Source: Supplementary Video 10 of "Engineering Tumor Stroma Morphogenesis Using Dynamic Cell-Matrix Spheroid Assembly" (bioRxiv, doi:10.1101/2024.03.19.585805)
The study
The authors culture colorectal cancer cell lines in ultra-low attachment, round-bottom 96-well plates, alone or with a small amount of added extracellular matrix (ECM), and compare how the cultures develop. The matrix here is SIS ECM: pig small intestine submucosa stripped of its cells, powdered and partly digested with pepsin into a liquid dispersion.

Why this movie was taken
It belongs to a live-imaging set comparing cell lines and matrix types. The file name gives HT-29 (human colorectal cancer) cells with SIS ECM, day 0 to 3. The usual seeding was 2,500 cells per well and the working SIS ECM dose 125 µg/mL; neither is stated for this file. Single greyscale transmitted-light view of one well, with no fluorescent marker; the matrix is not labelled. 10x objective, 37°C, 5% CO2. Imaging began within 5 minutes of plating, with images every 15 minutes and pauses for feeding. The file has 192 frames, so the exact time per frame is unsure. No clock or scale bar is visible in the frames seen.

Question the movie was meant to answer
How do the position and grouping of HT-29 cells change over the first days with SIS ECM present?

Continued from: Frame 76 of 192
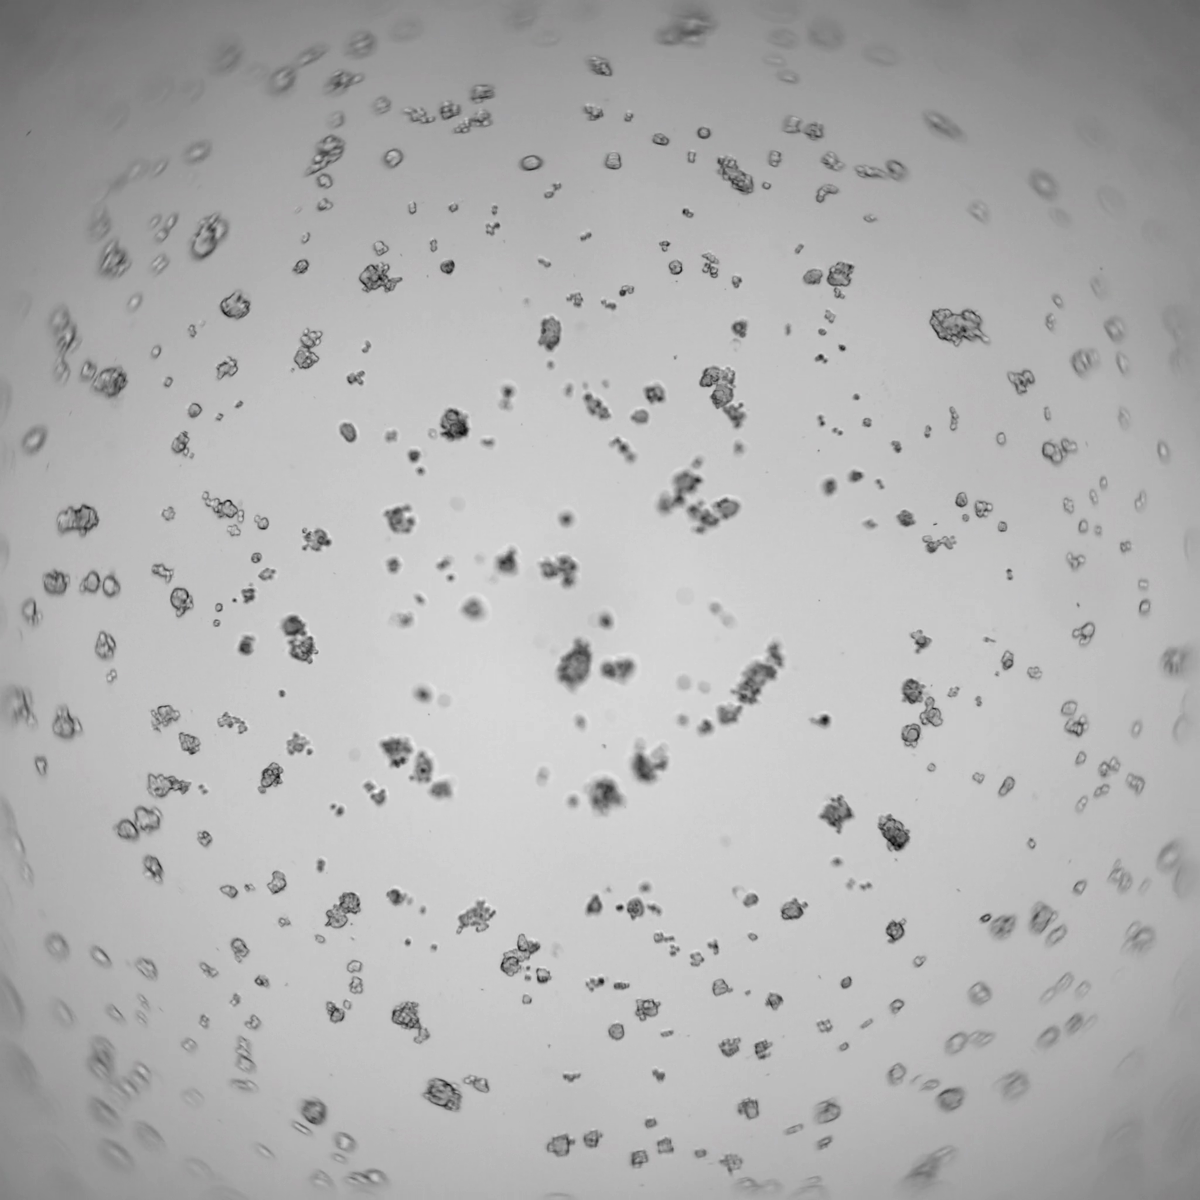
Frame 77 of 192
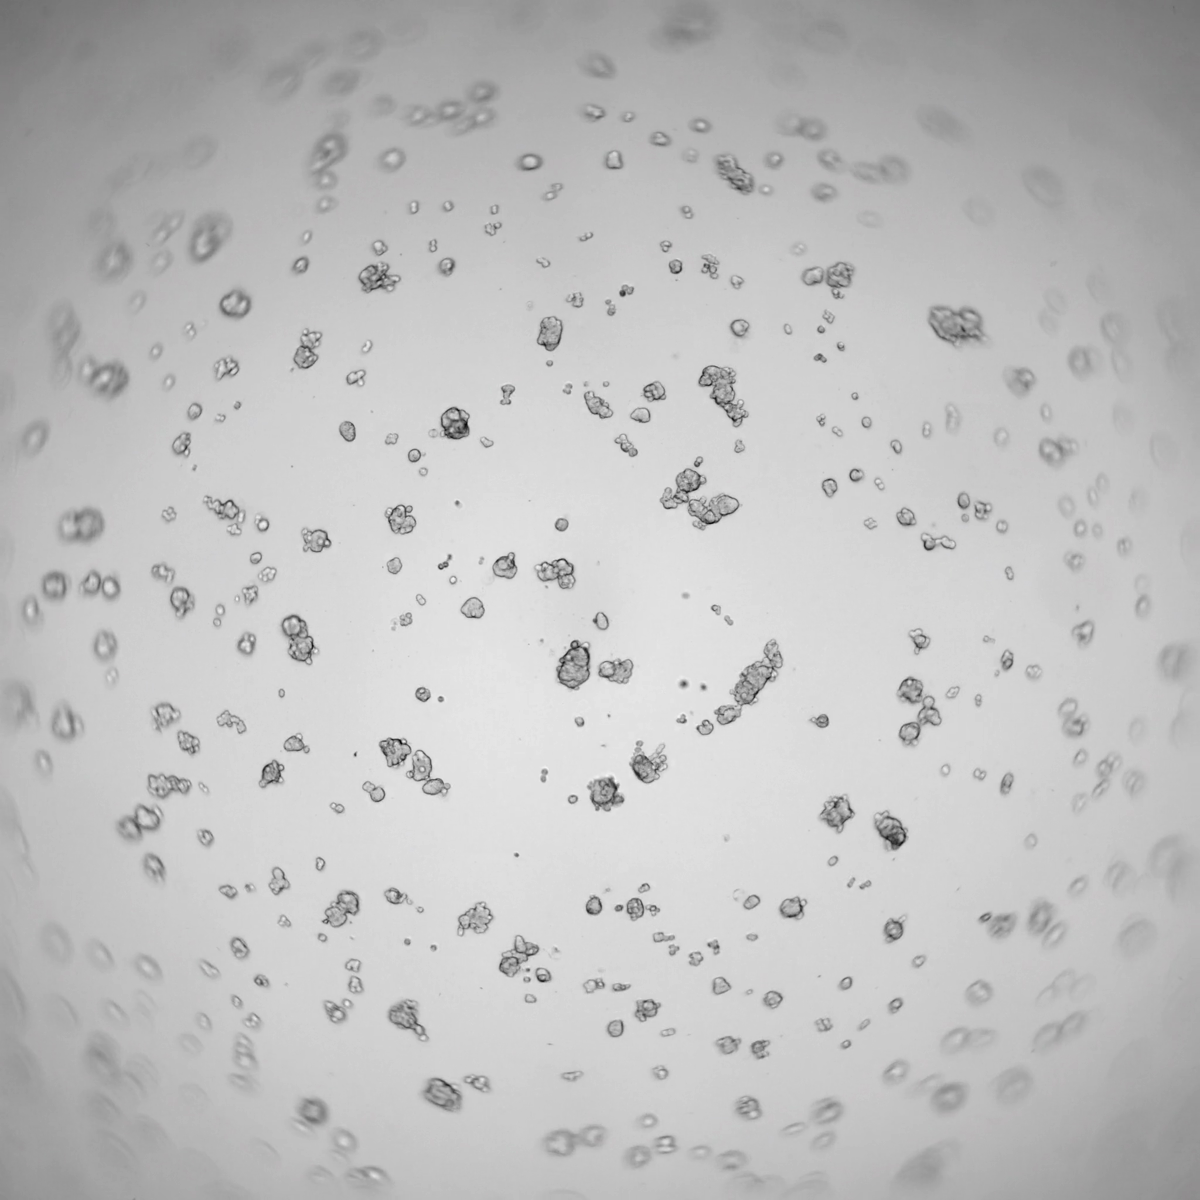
The HT-29 aggregates barely rearrange over this single step (about 15 minutes). Nearly all hold their positions, and the striking change at the well centre is refocusing. Central cells regain crisp outlines as the rim blurs, which supports the earlier view that their darkening was not cell death.

The sharper view shows uneven compaction. The large central aggregate and the oval in the patch above and right of it have smooth contours and obscured internal borders, consistent with strong E-cadherin adhesion and cortical tension. Others, including the pair below centre, still carry rounded cells and bead-like rows on their surfaces, probably recruits not yet drawn in.

The rod joins its lower lobe only through a narrow neck, and the smallest body beyond is still separate. Contact thus precedes full fusion. The lower-right pair may close slightly further, but no SIS ECM strand is visible between them.

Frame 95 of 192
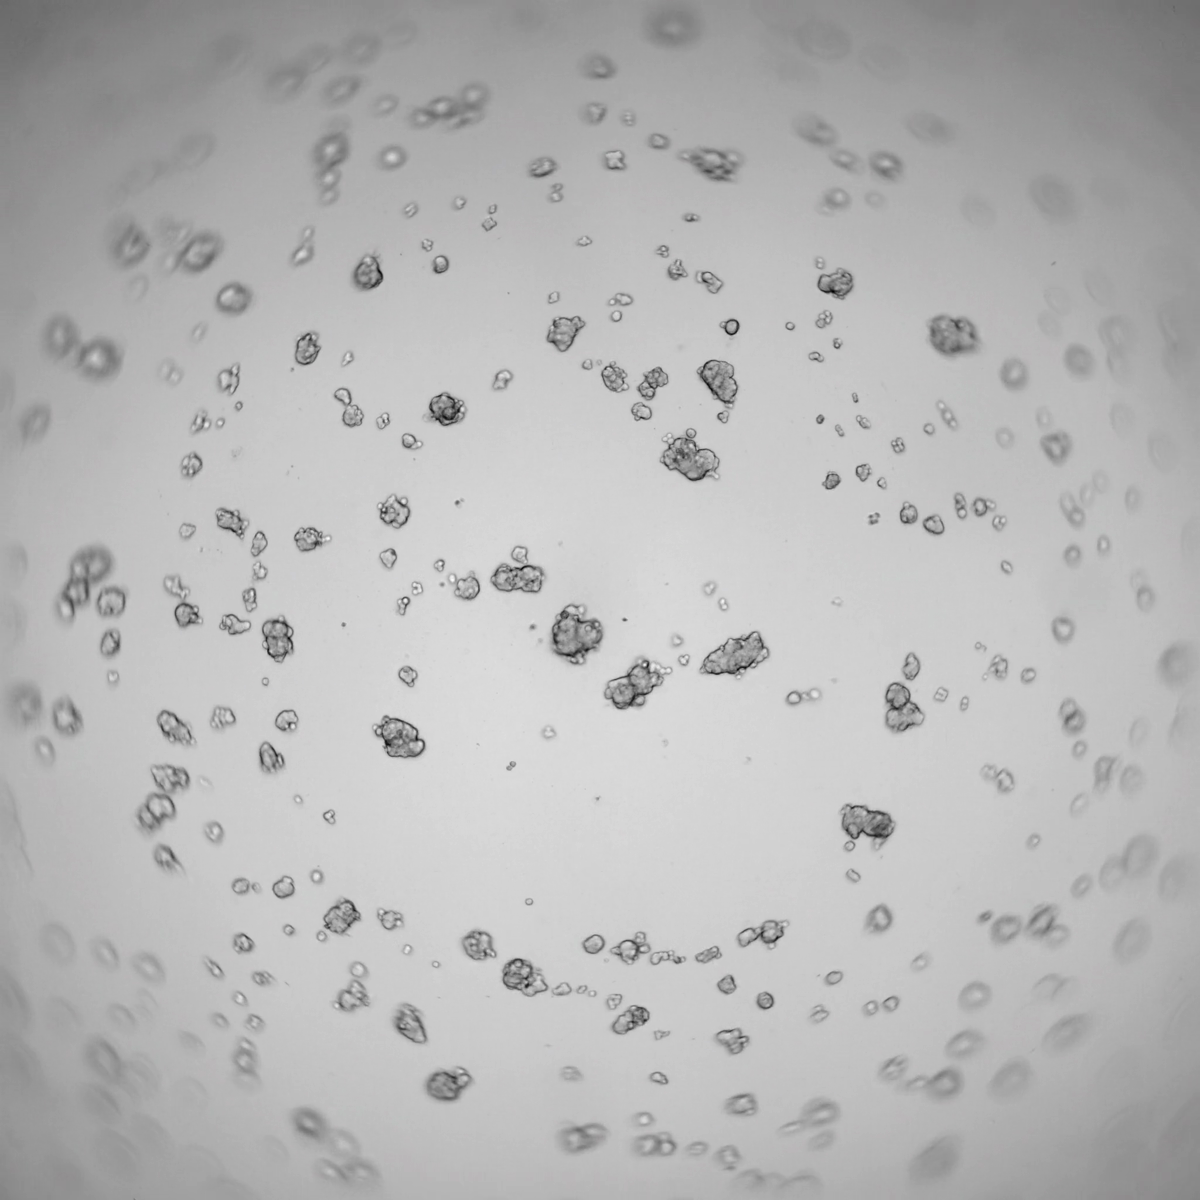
The HT-29 aggregates have moved from touching to widespread fusion over roughly 4.5 hours. The lower-right pair closes its gap, makes contact near mid-interval and shortens into one joined, still two-lobed body, while the large central aggregate absorbs its smaller neighbour. The patch above and right of it and the trio to its left also consolidate, and the rod takes in its lower lobe and shortens. Contact followed by slower rounding fits E-cadherin adhesion with actomyosin-driven compaction.

The pair below centre drifts slowly at first, then joins and travels quickly toward the central aggregate. Over that same stretch, the clusters farther down move the opposite way and line up in a loose arc, leaving bare space between. Gravity cannot explain this outward travel. An unseen SIS ECM network under integrin-based tension may have parted there and recoiled, carrying cells both ways, although local flow, including from feeding, remains possible. There is still no single spheroid, and many small groups persist.

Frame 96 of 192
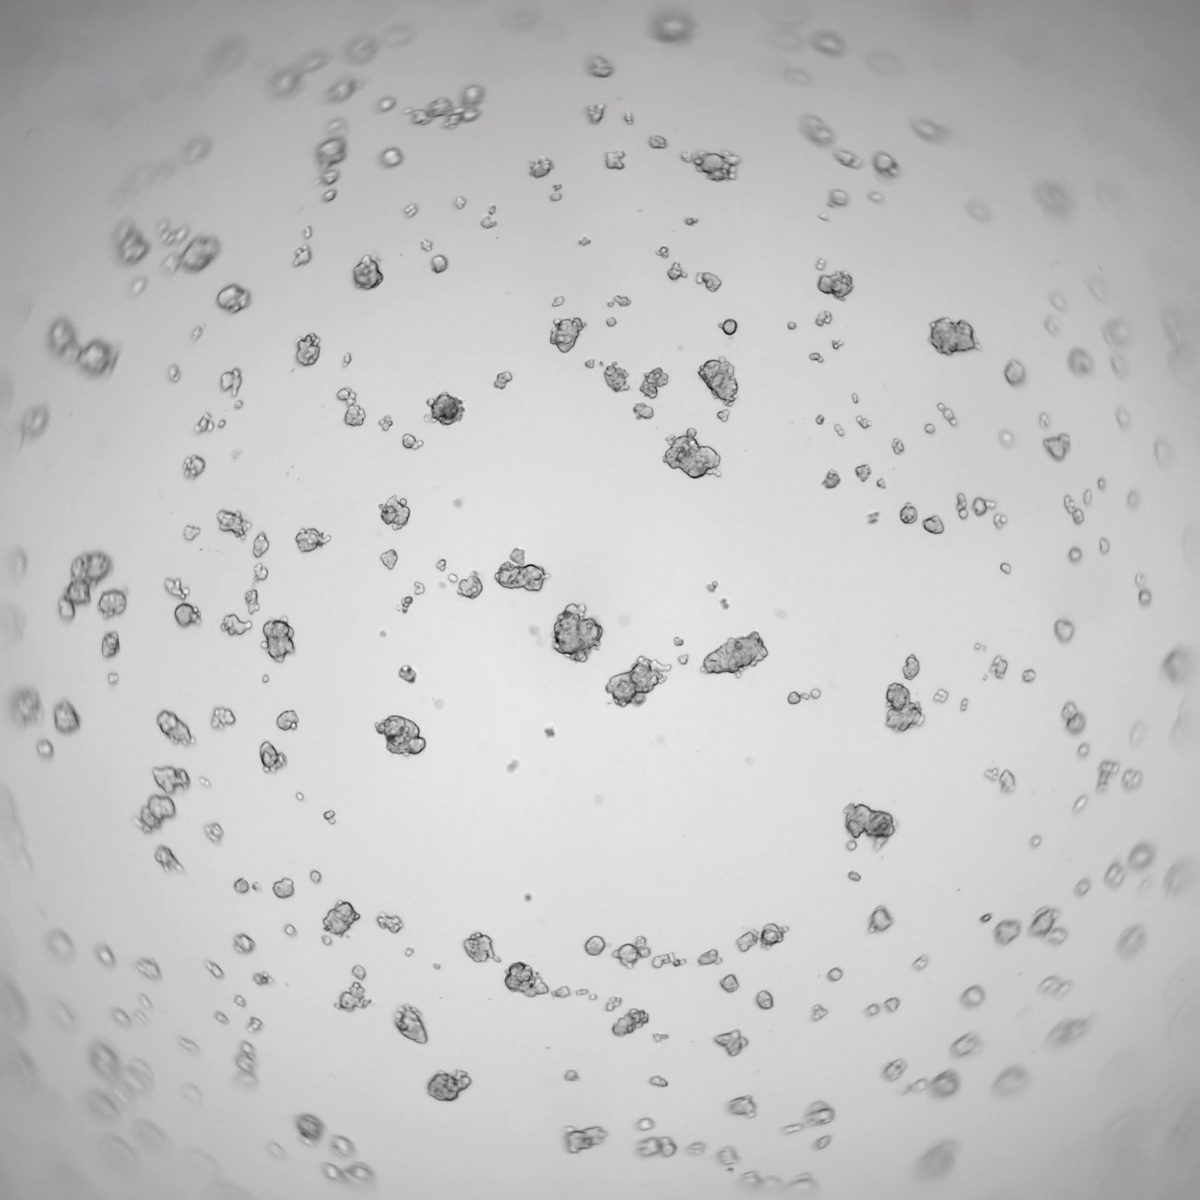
The HT-29 aggregates essentially hold their arrangement over this step (about 15 minutes). The pair that had travelled toward the large central aggregate stops short of it, still separated by a clear gap, and the clusters in the lower arc also stay in place with bare space between. Whatever drove the earlier opposing movement is therefore weak or paused now. That would suit a relaxed SIS ECM network or a flow that has ended, so this step does not separate the two.

Fusion remains incomplete. The travelling pair keeps a cleft between its lobes and carries round cells on its surface. The lower-right body also still shows two distinguishable lobes. Cohesion probably outpaces the slower cell rearrangement and actomyosin-driven rounding.

Small cells near the centre darken and blur as the rim sharpens, which indicates refocusing, not death.

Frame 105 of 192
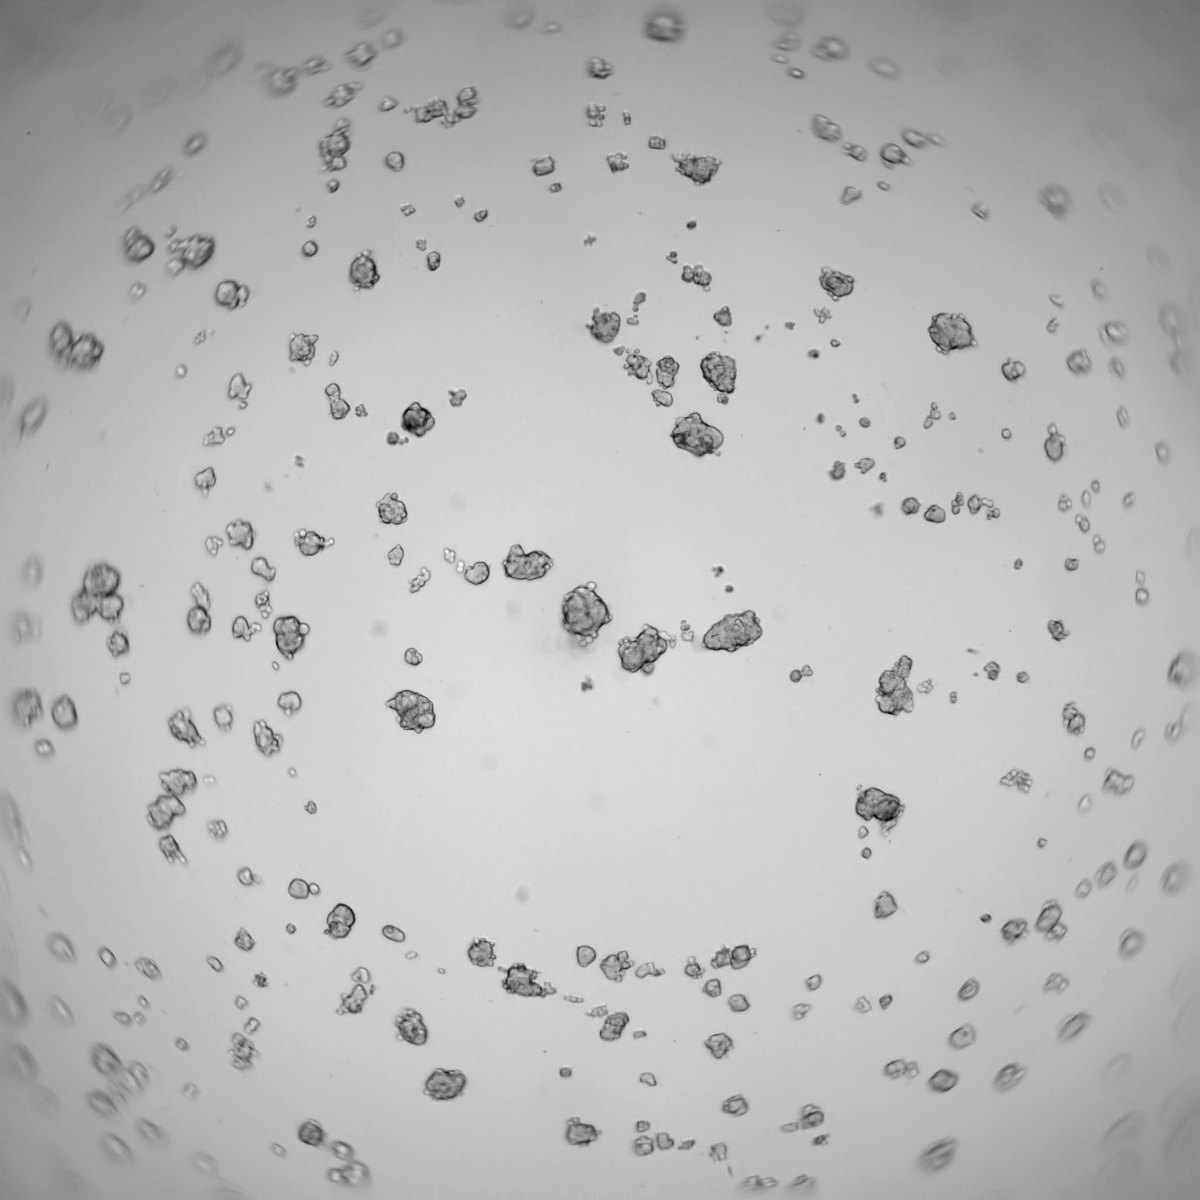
The HT-29 aggregates are drawing into separate local neighbourhoods while each one continues to compact. Over roughly two hours, the row around the large central aggregate shifts slowly away from the lower arc, whose right-hand members converge along the arc, so the bare floor widens. The last note's suggestion of a pause therefore held only for that step.

A second separation opens above and left of centre. The dark rounded aggregate moves outward with a small follower, while the cluster facing it moves steadily the other way, toward the upper-central group. Gradual opposite movement, with other aggregates nearly still, argues against stage drift or a brief feeding disturbance. It fits integrin-based pull through unseen SIS ECM that has yielded between groups, although sustained local flow remains possible.

The travelling pair becomes stouter and its cleft less distinct, and the lower-right lobes blend further. Actomyosin-driven rearrangement is probably catching up with adhesion, but gaps still separate the central bodies and no single spheroid forms.

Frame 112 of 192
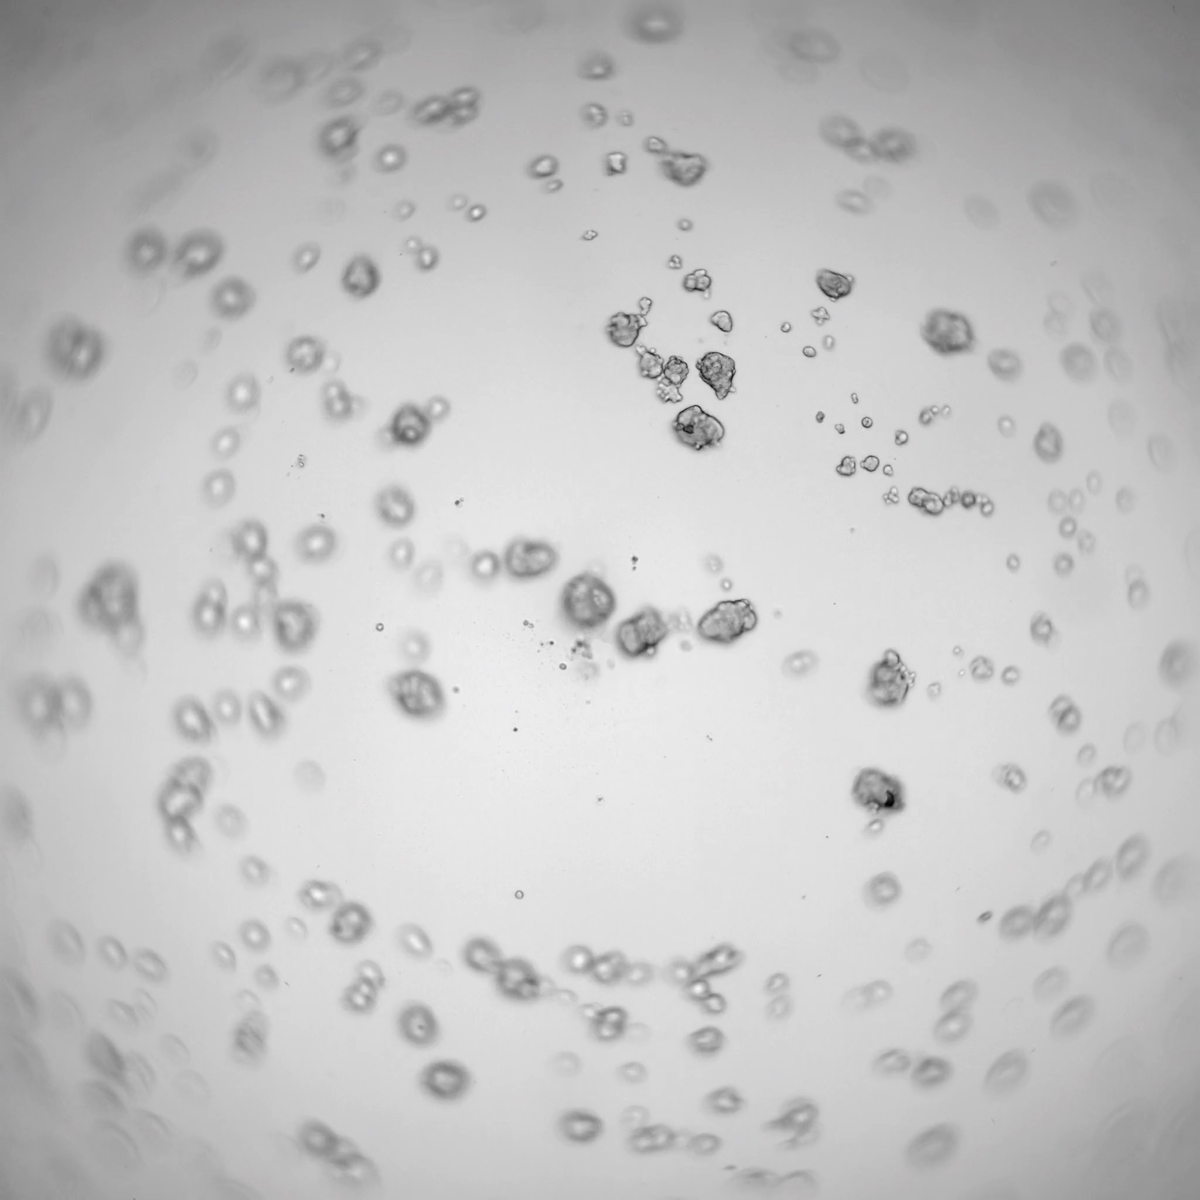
The HT-29 aggregates keep drawing together within neighbourhoods while the gaps between neighbourhoods widen slowly. Over nearly two hours, the left members of the upper-central group move steadily toward their denser neighbours and tighten the group. The dark aggregate facing them edges farther away. The central row creeps toward that group while the lower arc stays near its place, so the bare floor between them grows.

Many outer aggregates and out-of-plane specks barely shift, which argues against stage drift. Slow, sustained, regional movement fits integrin-based actomyosin pull on a hidden SIS ECM network better than a brief flow, but a steady current is still possible and no strands are visible.

Cell contact also continues to spread: to the right of the group, two small bodies in a row meet and begin to join. Refocusing blurs the left and lower clusters, so their smoother outlines do not show compaction. The specks near the central aggregate were already present as faint blurs, so they do not show it shedding cells.

